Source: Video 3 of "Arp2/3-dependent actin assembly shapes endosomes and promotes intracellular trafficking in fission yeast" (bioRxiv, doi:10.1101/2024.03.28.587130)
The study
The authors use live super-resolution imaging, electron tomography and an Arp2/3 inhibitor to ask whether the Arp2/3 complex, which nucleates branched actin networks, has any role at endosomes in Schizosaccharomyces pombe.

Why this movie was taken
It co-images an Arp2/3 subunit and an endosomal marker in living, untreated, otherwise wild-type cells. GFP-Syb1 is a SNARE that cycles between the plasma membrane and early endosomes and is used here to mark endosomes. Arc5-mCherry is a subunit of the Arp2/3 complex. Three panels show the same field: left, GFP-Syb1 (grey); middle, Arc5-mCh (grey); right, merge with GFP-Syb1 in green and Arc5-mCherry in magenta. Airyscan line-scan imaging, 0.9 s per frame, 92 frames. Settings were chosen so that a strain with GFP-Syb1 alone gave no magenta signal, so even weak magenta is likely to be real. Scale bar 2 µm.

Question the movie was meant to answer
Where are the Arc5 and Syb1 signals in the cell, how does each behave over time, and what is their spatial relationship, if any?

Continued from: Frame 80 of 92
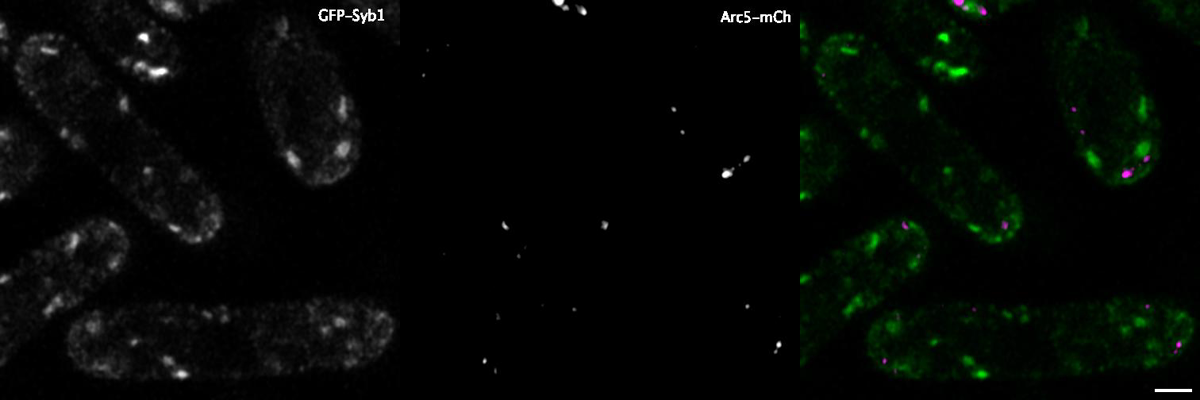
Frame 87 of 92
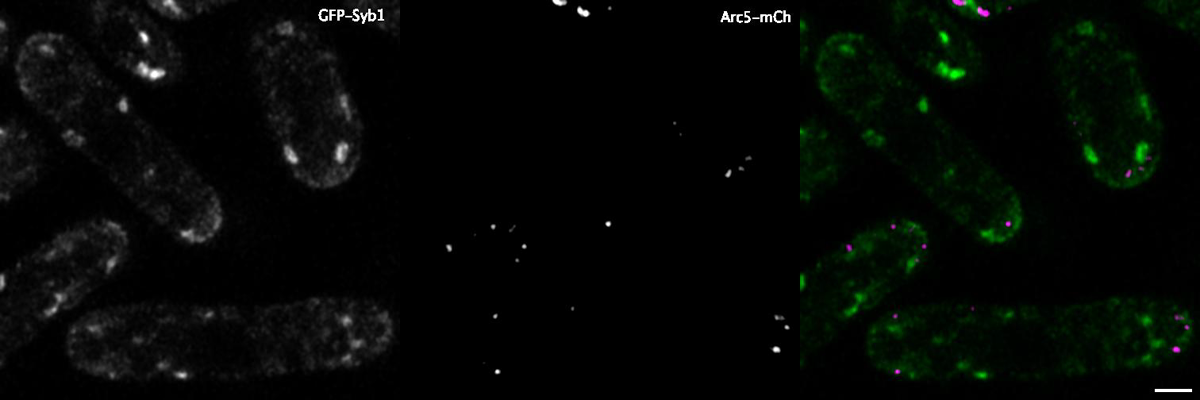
The left neighbour's small Syb1 rod now keeps Arc5 for most of the interval. A spot at its tip-facing end is weak or missing in the first few seconds, then sits on or against the rod in each of the last frames and once over its middle. It lies 0.5-0.6 µm beneath the cell edge, the usual patch depth, so a cortical patch above the rod remains possible. The same cell's tip spots fade for about two frames with it and return, while a spot farther back stays bright, so the dimming is local.

At the lower cell's left end, Arc5 recurs between the endosome and the cortex, usually with a gap of 0.2-0.4 µm to Syb1, and is best read as patches there. On the lower side, an Arc5 spot overlaps the end of a Syb1 body for several frames at patch depth.

The oval cell dismantles its Arc5 row over about 6 s; one end of the row abuts a large Syb1 body, and both Syb1 bodies persist. At the lower cell's right end, a side spot peaks and disappears as three bodies build near the tip. In the upper rod cell, side Syb1 bodies open into small hollow profiles almost without Arc5, probably cups or vesicles rotating through the section. Its tip Arc5 brightens, dims and recompacts in place.

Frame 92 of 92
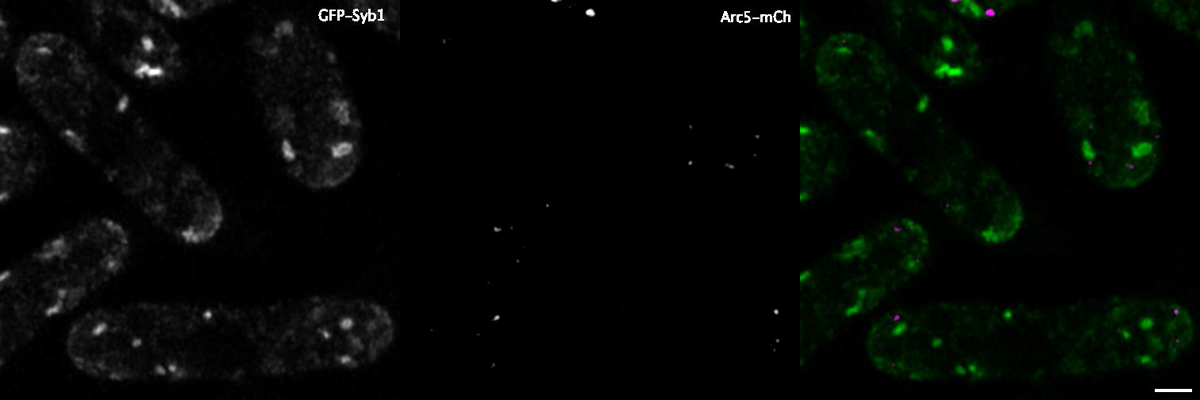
The tips are still turning over endocytic patches, while the closest Arc5-Syb1 contacts are again at the ends of endosomes. In the upper rod cell, the tip Arc5 spot fades over about 3 s, shifts inward by roughly 0.2 µm, briefly splits in two and is gone, fitting late patch disassembly. The Syb1 cap remains at the cortex. In the left neighbour, Arc5 stays on the small Syb1 rod for about 3 s more, brightens, then falls to a trace within a second, ending the movie's longest contact.

In the oval cell, an Arc5 spot appears near the cortex-facing end of one large Syb1 body within a second and stays for about 4 s. Arc5 beside the other body dims and rearranges as that hollow-looking body reorients. At the lower cell's left end, a bright Arc5 spot holds still at patch depth, 0.3-0.5 µm from a Syb1 body that becomes compact and bright, so it is probably a patch next to the endosome.

Over the whole movie, Arc5 is mostly cortical and transient, with small spots on or beside a subset of endosomes, never a coat along tubules. The few spots well inside the cell make local Arp2/3 on endosomes plausible, without proving recruitment or a role in remodelling.

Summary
Fission yeast cells add and retrieve membrane mainly at their growing ends. Syb1 cycles between the plasma membrane and early endosomes; in other work, Arp2/3-nucleated actin drives internalisation at endocytic patches, whose actin lasts about 20 s [PMC6977972]. Over 82 s, Arc5 spots turned over within seconds to tens of seconds, mostly at the tip cortex. At 22-26 s and again at 34-38 s, spots in the left neighbour moved 0.3-0.5 µm inward, the first while Syb1 stayed at the cortex. This exceeds the roughly 0.2 µm reported before scission [PMC6908435], so it fits internalisation and release. Other spots faded without visible inward movement.

Endosomes persisted longer while changing shape as rods, rings, crescents and tubules, usually without detectable Arc5. The lower cell's left endosome was the main exception. By 8 s a spot had come in from the cortex to touch it, and from 12 to 17 s weak Arc5 lay on it with one gap. At 55-62 s a spot appeared on it with no visible cortical origin, tracked around it and vanished. Arc5 seen near it afterwards began at the cortex, and from about 70 s it was mostly separated from Syb1 by a gap.

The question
Partly answered. Syb1 marks a faint tip-enriched rim and internal puncta, rods and tubules. Arc5 forms sparse spots: about 77% of detections lie within 0.75 µm of the cell edge, a zone holding about half the cell area, and only about 5% lie deeper than 1 µm. In the companion Lifeact movie, from a for3∆ strain, 20-30% of the actin spots in its central cell lie that deep. Taken together, Arc5 overlaps bright Syb1 no more often than expected if the Syb1 images are shifted in time. Spots deeper than 0.75 µm overlap it somewhat more than that, by an amount that depends on the threshold. Contacts are usually at an end or edge, never a coat along a tubule. Frames 62-70 give the strongest case: one spot stays on an endosome 0.9-1.4 µm beneath the edge while patches remain separate. The left neighbour's rod holds Arc5 longer (frames 79-90), but at patch depth. The movie supports transient local association. It does not prove recruitment, actin assembly or function, especially in one optical section.

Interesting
1. Arc5 reached one endosome in two ways: once with a spot that travelled in from the cortex (frames 1-11, weak Arc5 until 20), and once by appearing on it (frames 62-70). Vesicles may deliver Arp2/3 that lingers, or the membrane may recruit it. Confidence: moderate for the contacts, low for their cause. Fast volumetric imaging with an early endocytic coat marker and an actin probe could separate them.

2. Rings opened into crescents, and rods parted or rejoined, without detectable Arc5; the upper cell's lateral rod drew apart by frame 24 with none. Much endosomal shape change may not need Arp2/3, though tumbling cups and weak undetected Arc5 could also explain this. Confidence: moderate for absence of visible Arc5, low for true remodelling. Compare shape changes in 3D before and after acute Arp2/3 inhibition.

3. The oval cell's rods and roughly 4 µm tubule (frames 41-43) gave way to a few large compact bodies that lasted to the end (frames 73-92). Endosomes may coalesce or mature, but focal drift or light stress is possible. Confidence: low. Follow whole volumes at reduced light dose, with markers for early and later endosomes.

